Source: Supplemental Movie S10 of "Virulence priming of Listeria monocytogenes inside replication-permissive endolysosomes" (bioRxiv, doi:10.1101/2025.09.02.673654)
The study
The authors infect human epithelial cell lines with the bacterium Listeria monocytogenes and study eSLAPs, membrane compartments carrying LC3 and LAMP1 in which some bacteria stay instead of reaching the cytosol early. They ask how bacterial membrane-damaging proteins affect these compartments.

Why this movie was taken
Listeria normally secretes the pore-forming toxin listeriolysin O (gene hly). Here hly is replaced by the gene for a related toxin, perfringolysin O (strain Δhly::pfo-myc). Live LoVo cells (human colon adenocarcinoma) stably express mRFP-LC3 (cyan), a marker used to label eSLAPs. Bacteria constitutively express GFP (orange). Actin is magenta. Single panel; spinning disk, maximum projection of a z-stack. The printed clock, taken as time after infection, runs from 03h02m to 07h56m over 43 frames, about 7 min apart; the caption gives 3 h to 7 h 30. Scale bar 10 µm.

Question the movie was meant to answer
What happens over time to bacteria secreting perfringolysin O instead of listeriolysin O, in their number, their position and the LC3 signal around them?

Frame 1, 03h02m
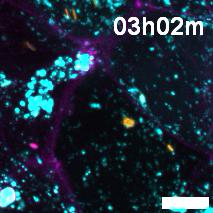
Listeria enters an epithelial cell inside a plasma-membrane-derived vacuole. It normally perforates that vacuole with listeriolysin O and its phospholipases, reaches the cytosol, multiplies and recruits actin through ActA. Some bacteria instead stay in eSLAPs, membrane compartments carrying LC3 and LAMP1. Here perfringolysin O replaces listeriolysin O. In other work this related toxin can open vacuoles, but it is less restrained by pH and more toxic to the host cell. The experiment asks whether its pores permit residence in an LC3 compartment, growth or escape, or destroy the niche.

At about 3 h, the LoVo monolayer looks intact, with cortical actin outlining adjoining cells, and infection is sparse. The central cell holds a compact, rounded GFP-positive body about 2.5 µm across, probably a few bacteria packed together, and a separate rod lies near its border; fainter rods occupy neighbouring cells. No continuous LC3 coat is evident around the compact group, and LC3 merely touches one end of the rod, so their compartment is unresolved. The central cell also has only about half the diffuse LC3 signal of the cell across its border, so it probably expresses the reporter weakly and a thin coat could be missed. No GFP-bright bacterium shows an actin shell or tail, but one actin-rich, bacterium-sized body without clear GFP already lies in an adjoining cell; it could be an actin-coated bacterium or a vesicle.

Most LC3 is not associated with bacteria: small puncta are widespread, and one cell contains large clusters, probably autolysosomes, since mRFP survives acid, or reporter aggregates.

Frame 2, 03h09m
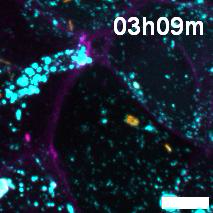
The bacteria in the central cell stay confined. The compact group has shifted by only about 1 µm, and its outline has changed from round to oblong, roughly 3 µm long, with hints of rods lying side by side. Its projected area is unchanged, so reorientation of packed rods explains this better than growth; in LoVo cells Listeria has been measured to double in roughly 100 minutes, in eSLAPs as in the cytosol (PMC7580998). The single rod nearby has barely moved. LC3 lies close to the group and touches the rod but encloses neither, and no actin gathers on them, so their compartment remains unresolved.

In neighbouring cells, the faint rods have changed position by several micrometres without visible actin tails. They may be carried inside vacuoles or shifted with the cell, but 7-minute sampling prevents matching them individually. The actin-rich body in the adjoining cell is still there, about 2 µm away from its earlier place, so it is more than a one-frame flicker, though GFP within it is still unclear.

The large LC3 clusters next door have rearranged into separate, round, closely packed bodies strung along the cell. This favours mobile vesicles, probably autolysosomes, over a rigid reporter aggregate, and no bacteria are evident within them.

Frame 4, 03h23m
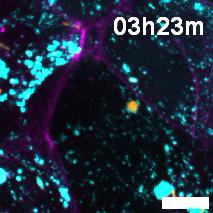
The compact bacterial group is still confined, and faint LC3 now flecks its edge. It has rounded up again to about 2.5 µm, so its earlier oblong outline was reorientation rather than growth, and it has drifted about 3 µm toward the cell border. The LC3 is patchy: it could be recruitment to a perfringolysin-damaged vacuole or small LC3 vesicles docking nearby, and it does not yet establish an eSLAP.

The single rod, if it is the same one, has travelled roughly 9 µm in 14 minutes, most of it in the first 7, and now lies against a large LC3-rich body deeper in the cell. It shows no actin tail. Transport inside a vesicle along microtubules is a plausible explanation; passive drift is also possible. Contact in this projection does not show fusion or capture.

Next door, the LC3 vesicles keep regrouping. One faint rod there touches actin near the cell junction, but that actin belongs to the junction as plausibly as to the bacterium.

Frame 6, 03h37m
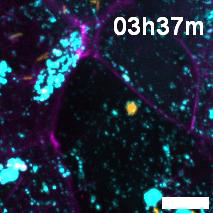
The compact group in the central cell stays parked beside the cell border but begins to enlarge. Over 14 minutes its projected area rises by about 15% and its total GFP by about 20%, after staying flat until 03h23m. The two rising together suggest the bacteria have started to multiply rather than merely turned, although the step is small. They show no dispersal and no actin shell. The LC3 flecks at the group's edge at 03h23m had largely gone by 03h30m and have not rebuilt. The earlier contact therefore looks like passing vesicles rather than early eSLAP coating, though a very thin LC3 layer could escape detection in this weakly labelled cell.

The rod deeper in the cell still touches its large LC3 body as both move about 3 µm, while shifting from its flank to another side. They may be tethered, but a second LC3 body nearby shifts the same way, so shared cytoplasmic flow could explain it.

Next door, LC3 vesicles have gathered into a tighter band along the cell border. Several rods lie beside it without LC3 coats or actin tails. A bright spot within the band overlaps another marker, either actin or GFP, so bacterial capture there is unproven.

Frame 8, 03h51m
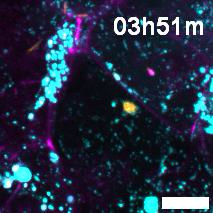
The compact bacterial group keeps enlarging in place beside the cell border, becoming slightly broader and lumpier, over 3 µm long. Its area and total GFP have now risen by a quarter to over a third since 03h23m, a trend that rods turning in place would not give, so slow multiplication is the likelier reading. LC3 puncta remain nearby without forming a coat, and no actin gathers on the group.

Other cells show more actin-rich bodies like the one seen at the start. A short one with some GFP overlap appears in one cell at 03h44m, and a similar 1.5-2 µm body appears in another at 03h51m. They are bacterium-sized, so they may be cytosolic Listeria with ActA-driven shells. However, GFP is weak, no tail is visible and neither persists across frames; actin-coated vesicles remain possible.

The rod beside the large LC3 body is no longer visible, but that site lies at the field edge, so its fate is unknown. Next door, the LC3 band loosens into distinct spheres. Several now show pale overlap, weakening the idea that the earlier bright spot was one captured bacterium.

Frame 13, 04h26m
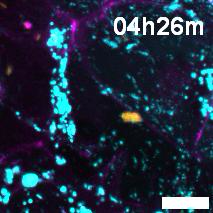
The compact bacterial group is growing while still held together. It lengthens stepwise over 35 minutes from about 3.3 to 4.5 µm, keeping a similar width, with its rods apparently packed in parallel. Its projected area rises by more than a third and its total GFP by about a third, which fits bacterial multiplication better than rods turning or spreading. The group neither disperses nor gathers actin, so release is not evident. LC3 puncta only pass by. In other work multi-bacterial vacuoles in LoVo cells carried LC3 (PMC7580998), but this host labels weakly for LC3, so an unseen coat does not exclude an eSLAP.

In other cells, actin-rich, bacterium-sized bodies keep recurring. The cell that held one at 03h51m still has one at 03h58m, about 10 µm away, and another cell shows one at both 04h19m and 04h26m, initially beside a GFP rod. This strengthens the case for a few cytosolic bacteria, though no clear tail confirms it.

Next door, LC3 vesicles stretch along the border and keep regrouping without visible bacteria inside.

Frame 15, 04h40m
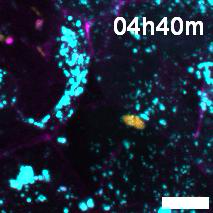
The compact bacterial group keeps lengthening as one body, consistent with slow multiplication inside a confining compartment or as a cohesive microcolony. It changes little by 04h33m, then reaches about 5 µm by 04h40m at similar width, tilting as it does so. Its GFP looks dimmer and more speckled, perhaps from looser packing or a focus shift, so growth is better supported than proven. A few larger LC3 vesicles gather on one flank, one touching it at 04h40m, but they form no coat, and no actin shell appears.

In the neighbouring cell, two actin-rich bodies are present at once. At 04h40m one has GFP beside it and the other is pale from apparent GFP overlap, strengthening the case for actin on some bacteria. Nearby rods remain bare, and there are still no clear tails.

The LC3 band there bows into an arc while the adjacent junction shifts about 3 µm the same way, so cell-shape change probably carries much of it.

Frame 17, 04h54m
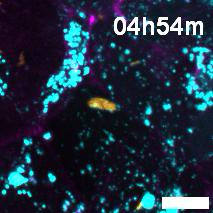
The bacterial group is still multiplying, or at least extending, as one cohesive unit while it travels through its host cell. Over 14 minutes it lengthens from about 5 to 6 µm at nearly constant width, with rods side by side. It moves roughly 7 µm toward the border with the LC3-rich neighbour, mostly in the first 7 minutes. The cell junction shifts only about 2-3 µm, so cell-shape change alone does not carry it. With no actin tail, motor transport of a vacuole or cytoplasmic flow is likelier than ActA motility.

The LC3 vesicles that flanked the group did not follow it, so that contact was not coat formation; only a small punctum now touches its trailing end.

A rod lies against a large LC3 body near the field edge, possibly the pair lost earlier, suggesting lasting association, but LC3 does not surround it. Another thin, bare rod appears above the group. The neighbour's actin-rich bodies are gone from view, so their link to bacteria remains unproven.

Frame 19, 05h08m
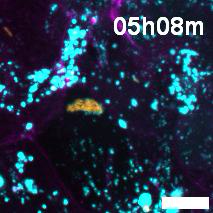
The bacterial group keeps multiplying as one cohesive colony. It lengthens from about 6 to nearly 8 µm and becomes slightly broader. Since 3 h both its projected area and its total GFP have risen about threefold. Because the two keep pace, growth explains the enlargement without much spreading. Total GFP has doubled about every 75 minutes since 03h23m, at the fast end of the rates reported for Listeria in LoVo eSLAPs, about 100 ± 36 minutes (PMC7580998). No rods are visibly leaving the colony, and there is no actin shell or tail.

Faint, patchy LC3 now borders its lower flank and one end at both 05h01m and 05h08m, over about a third of its edge. This could be early recruitment to a damaged vacuole, a weakly labelled eSLAP membrane or small vesicles passing close by; it is not yet a continuous coat.

The group moves about 4 µm toward the border, but the junction and LC3 bodies elsewhere shift similarly, so tissue and cell movement probably explain much of this drift.

The rod touching the large LC3 body stays associated, ending as a pale GFP-LC3 overlap at its edge, possibly through reorientation or partial enclosure. Next door, the LC3 band folds around an actin-rich bend.

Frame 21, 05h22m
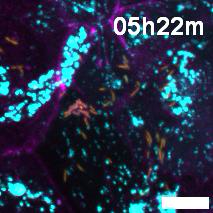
The bacterial colony breaks open and its rods scatter, most simply because the vacuole holding them has ruptured. At 05h15m it was still a closed, smooth oval with faint LC3 flecks along its lower flank. Seven minutes later, only a loose, jagged remnant remains, and roughly twenty separate rods lie up to about 20 µm away. Growth cannot supply so many this fast, so they had accumulated inside. In other work, bacteria in LoVo eSLAPs likewise stayed unexposed to the cytosol until the vacuole ruptured and they dispersed through the cell (PMC7580998). Perfringolysin O, perhaps with the phospholipases, may have weakened the membrane; swelling or pressure from growth could have contributed.

Actin now covers the remnant, within one interval of rupture, consistent with ActA meeting cytosolic actin. Most freed rods carry little or none, and no comet tails are clear, so pressure release and cytoplasmic flow are likelier than actin motility for the first dispersal. The freed rods lack LC3 coats, though some lie among LC3 vesicles. The host's border with the LC3-rich neighbour persists, but its border on the far side has become faint and rods lie on both sides of it, so cells overlapping in projection could hide which rods are in the host.

This sudden release favours a confining vacuole over the freely cohesive microcolony considered earlier; whether it was a weakly LC3-labelled eSLAP remains open.

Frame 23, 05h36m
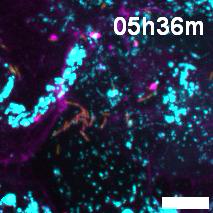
The burst colony keeps unpacking, but part of it holds together. By 05h29m the dense remnant has opened into branching arms of rods laid end to end, spanning about 8 µm, and by 05h36m the arms are still there, one reaching the cell junction. Actin signal overlaps them in all three frames, which strengthens the case that these bacteria are cytosolic with ActA-recruited actin. No tails are resolved, so incomplete separation after division or shared actin may be linking the rods.

Most scattered rods disappear from view, especially within the first 7 minutes. Movement out of the imaged depth or field is likelier than mass killing, though lysis cannot be excluded. Several rods still seen at 05h29m carry more actin than those at 05h22m, but without tails actin motility is not shown to drive the loss.

A small GFP body overlaps LC3 at 05h29m, and another about 2 µm from that place does so at 05h36m. They are probably one body, so this may be more than a passing contact, but enclosure is not resolved.

At 05h36m, bright actin-rich bodies about 2 µm long appear, one near a persistent rod. These may be actin-coated bacteria, but GFP within them is unclear. The LC3-rich cells remain, without visible collapse.

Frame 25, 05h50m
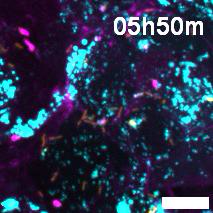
The colony released by the earlier rupture finishes breaking up, and its bacteria spread through the host cell. At 05h43m the branching network still spans about 8-9 µm, but more openly; by 05h50m only a short angled chain remains, with single and paired rods scattered up to roughly 15 µm away. Most rods visible here lack LC3 coats and resolved tails, so local actin pushing and cytoplasmic flow both remain possible.

A few bacteria may now be meeting LC3. The small GFP body that LC3 touched at 05h36m persists through both later frames, brighter and rounder, with LC3 overlapping or flanking it. One end of a nearby chain also gains LC3 and actin signal. This strengthens the case for lasting association, perhaps recapture, but neither is clearly enclosed.

In the LC3-rich neighbour, two actin-rich bodies, each 2-2.5 µm long, lie nearly end to end at 05h50m. The lower has a faint trailing streak, a possible first tail. Their size and alignment suggest actin-coated daughter bacteria, though GFP is not evident in them.

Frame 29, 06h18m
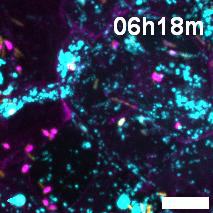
Actin-rich, bacterium-sized bodies are accumulating in the territory beside the burst host. They rise there from about two to eight in 28 minutes, mainly at 06h11m and 06h18m, too fast for division alone. Cytosolic bacteria probably have arrived there or newly recruited actin. Some bodies touch thin GFP rods, supporting a bacterial link, but many show no clear GFP and could be actin-coated vesicles.

The scattered colony has largely left the central cell's view. One LC3- and actin-flecked chain becomes a thin arc, then a straighter actin-GFP streak several micrometres long. This resembles a comet tail, although no bacterium clearly leads it.

LC3 association is not lost everywhere. The small GFP body stays pale with LC3 overlap in every frame, changing from blocky to oblong, so a lasting LC3 compartment is now more likely. A pale spot also persists inside the LC3 band from 05h57m, where an actin body had touched it; capture is plausible, but overlap in projection remains possible. Cell borders persist without gross collapse.

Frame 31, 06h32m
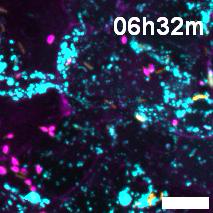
Bacteria now appear to occupy two settings: an actin-rich population in the cytosol and a smaller LC3-associated one. Beside the burst host, actin-rich bodies rise modestly from about nine to twelve, probably through arrival or division. One in the central cell's neighbourhood changes from a lump to two clear lobes with a GFP rod alongside, as expected for actin-coated daughter bacteria, though GFP inside the lobes is not evident.

The small GFP body keeps its LC3 overlap, becomes somewhat larger and travels about 5 µm, mostly after 06h25m, to the edge of an LC3 vesicle cluster. This favours a lasting LC3 compartment, though enclosure is unresolved. Three further candidates appear. At one field edge, GFP is embedded in or overlies a large LC3 mass; at another, an elongated body with GFP and LC3 signal together comes partly into view; and at 06h32m a bright GFP rod about 3 µm long touches an LC3 cluster without a coat.

The actin-GFP streak lasts through 06h25m, then breaks into faint pieces, so a decaying tail or separating rods both fit. The pale spots within the neighbour's LC3 band fade or shrink, weakening the earlier case for capture there.

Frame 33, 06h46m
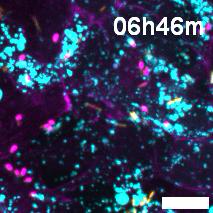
Actin-rich, bacterium-sized bodies increasingly touch or overlap LC3 vesicles, so some bacteria may be recaptured after reaching the cytosol. In the LC3-rich neighbour, two or three of these bodies lie within or against the vesicle clusters at 06h39m and 06h46m, and one turns partly pale as LC3 overlaps it. This revives the case for capture there that I thought was weakening. Others elsewhere also touch LC3, but without clear GFP inside them, actin assembling on autolysosomes fits too.

Beside the burst host, the actin-body count dips and then partly recovers, staying below its earlier peak, so accumulation has stalled. In the central cell, the two-lobed body resolves into two separate bodies by 06h46m, consistent with daughter bacteria parting; a nearby rod now overlaps actin.

The small GFP body keeps LC3 at its flank. Near the field edge, several rods become distinct within the LC3 mass and one projects outward, suggesting growth, loosening or early exit. Another GFP rod travels about 5 µm onto an LC3 cluster, without a resolved coat.

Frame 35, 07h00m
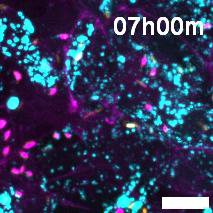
Actin-rich bodies and LC3 vesicles meet only briefly in most places, so lasting recapture looks uncommon. In the LC3-rich neighbour, the pale actin-LC3 overlap in the lower cluster is gone by 06h53m, and actin-rich bodies then lie outside that cluster, one with GFP at its tip at 07h00m. The GFP rod that reached an LC3 cluster is also no longer seen there, so that contact was probably transit. One exception is a body in the cluster across the junction, which turns steadily paler and more compact, supporting association or capture.

The small GFP body persists with LC3 puncta beside it, without a resolved coat. In the central cell, the paired actin bodies move from about 1.7 to 3 µm apart, strengthening the daughter-bacteria reading. Beside the burst host, about five bodies line up at 06h53m and then spread, without a clear rise in number.

LC3 clusters separate across the junction, and a 2.7 µm LC3 sphere enters view with only a faint rod alongside. No cell visibly collapses.

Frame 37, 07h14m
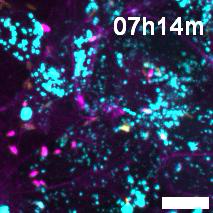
LC3 contacts with actin-rich bodies are turning over: some end while others form. In the cell across the junction from the LC3-rich neighbour, the pale body embedded in the cluster persists at 07h07m but is gone from it by 07h14m. That weakens the case for stable capture, although it may be the pinker body now at the cluster's edge.

In the cell to its other side, two bodies grow steadily paler as LC3 overlaps them. If these are bacteria, loss of the actin shell may let autophagy receptors reach their surface. In other work ActA and its actin help Listeria avoid autophagy (PMC4430529), but GFP inside the bodies is not resolved.

Of the presumed daughter pair, only one actin-rich body remains at 07h07m and 07h14m. A pale, LC3-rich body lies about 2 µm from it, but whether that is the second member without its actin or an unrelated vesicle cannot be told, so the daughter-bacteria reading is not carried further.

The small GFP body persists, broader, with LC3 still overlapping it and at one flank but no continuous coat. Beside the burst host, actin-rich bodies fall from about ten to seven or eight, probably through departure or actin loss.

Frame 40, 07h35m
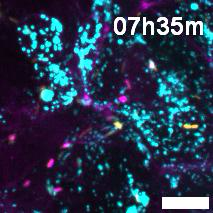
Association between LC3 and bacteria keeps turning over, with one stronger candidate for lasting contact. Beyond the central cell, an actin-rich body with adjoining GFP stays in nearly the same place and becomes compact and pale as LC3 overlaps it, GFP still visible at its tip at 07h35m. This fits an actin-coated bacterium being targeted by autophagy, though enclosure is unresolved. In the same territory, the two bodies I read at 07h14m as steadily gaining LC3 are no longer seen by 07h21m, so capture there now looks doubtful.

From 07h21m a bright GFP rod emerges beside the LC3 cluster, then lies clear of it at 07h35m, about 3 µm long and notched midway, probably dividing. It has no LC3 coat or actin shell. Its brightness and place suggest it could be the rod that met this cluster earlier, having stayed hidden nearby. The small GFP body loses its conspicuous LC3 flank, but LC3 still overlaps the body itself.

Beside the burst host, actin-rich bodies drop from about seven to five, with no sign of expansion. The large LC3 sphere drifts along with its neighbouring vesicles, with faint GFP now at its rim.

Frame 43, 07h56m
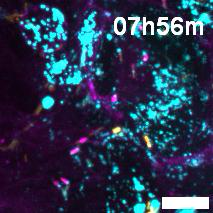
By nearly 8 h, no large LC3 compartment has replaced the burst vacuole, and only one small candidate for lasting residence remains. The small GFP body persists with LC3 overlapping it, and since 05h50m it has grown from about 2 to about 3.5 µm² in projection with a similar rise in GFP. Slow growth in an LC3 compartment fits, though no continuous rim is resolved and focus may contribute. My other candidate for capture was wrong: beyond the central cell, the pale body loses its LC3 overlap by 07h49m and remains actin-rich, with LC3 puncta only alongside.

The notched GFP rod travels about 9, 5 and then 7 µm in successive intervals, reversing direction without a visible actin tail. Motor transport in a vacuole or cytoplasmic flow fits; it neither splits nor clearly lengthens.

Beside the burst host, four bright actin-rich bodies remain. Two that were over 6 µm apart now lie within about 2 µm, so pairing can arise by convergence, not only by division.

At the field edge, several GFP rods appear among large LC3 bodies from 07h49m, suggesting local association or growth, though enclosure is unresolved. The large LC3 sphere separates from its cluster, GFP touching only its outside. Cell junctions persist.

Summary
*Listeria* enters a cell in a vacuole and must breach that membrane to reach the cytosol, where ActA can recruit actin. Here, perfringolysin O replaces listeriolysin O. At 03h02m a few bacteria form a compact GFP group about 2.5 µm across. From about 03h30m they enlarge as a unit, reaching 4.4 µm by 04h26m and nearly 8 µm by 05h08m. Area and total GFP both rise about threefold by 05h15m, doubling roughly every 65-75 minutes, as expected for multiplication inside a confining vacuole. LC3 touches the group's edge only in patches. Between 05h15m and 05h22m the group bursts open and about twenty rods scatter, most simply through vacuole rupture, while actin covers the remnant. The remnant unpacks until about 05h50m, and most rods then leave view. Actin-rich, bacterium-sized bodies accumulate beside the burst host from 06h11m, peak near twelve at 06h32m and decline to four by 07h56m. Most contacts with LC3 form and dissolve, and no cell grossly collapses.

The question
The movie answers partly. One group of bacteria secreting perfringolysin O increased in number while confined (about 03h30m to 05h15m), then dispersed abruptly by 05h22m, apparently into the cytosol. So this toxin is compatible with both prolonged vacuolar growth and later escape. The growth rate is close to that reported for listeriolysin O-secreting bacteria in LoVo eSLAPs, about 100 minutes per doubling (PMC7580998). In the companion movie of wild-type bacteria, an LC3-rich group also appears to disperse, between about 04h06m and 04h20m, and free rods then multiply until they fill much of the field. Here freed rods thin out instead, but rods leaving the imaged depth could explain that. In the companion movie of the Δhly::hla strain, the growing group keeps LC3 around most of its edge and stays closed to 07h30m. Here LC3 lines at most about a third of the edge shortly before rupture. The caption treats the group as an eSLAP; its host cell shows weak diffuse LC3, so a faint coat does not exclude one. One field per strain cannot show what perfringolysin O specifically caused.

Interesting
First, release is collective: the group stays closed for over two hours, then opens within one 7-minute interval, and the remnant carries actin at once. Growth pressure or accumulated toxin may push the membrane past a threshold. I am fairly confident of the sudden opening, not its cause. Faster imaging with galectin-3 and a vacuolar fluid dye, with bacterial growth blocked, would test this.

Second, many late actin-rich bodies lack visible GFP, and one already exists at 03h02m. Similar bodies with little GFP are more numerous in the wild-type and Δhly::hla movies, so they are not peculiar to perfringolysin O. Actin-coated bacteria are the likeliest reading, with moderate confidence; actin-coated vesicles or damaged bacteria binding the probe remain possible. Antibody against *Listeria*, phalloidin, a viability dye and an actA deletion would separate these.

Third, a small GFP body overlaps LC3 from about 05h29m to the end and nearly doubles in area, while most freed rods are LC3-free. This could mark slow growth in a vacuole after or beside the burst; overlap in projection, focus changes or autofluorescence could mimic it, so confidence is low to moderate. LAMP1 labelling, a growth-dilution reporter and correlative electron microscopy would tell.

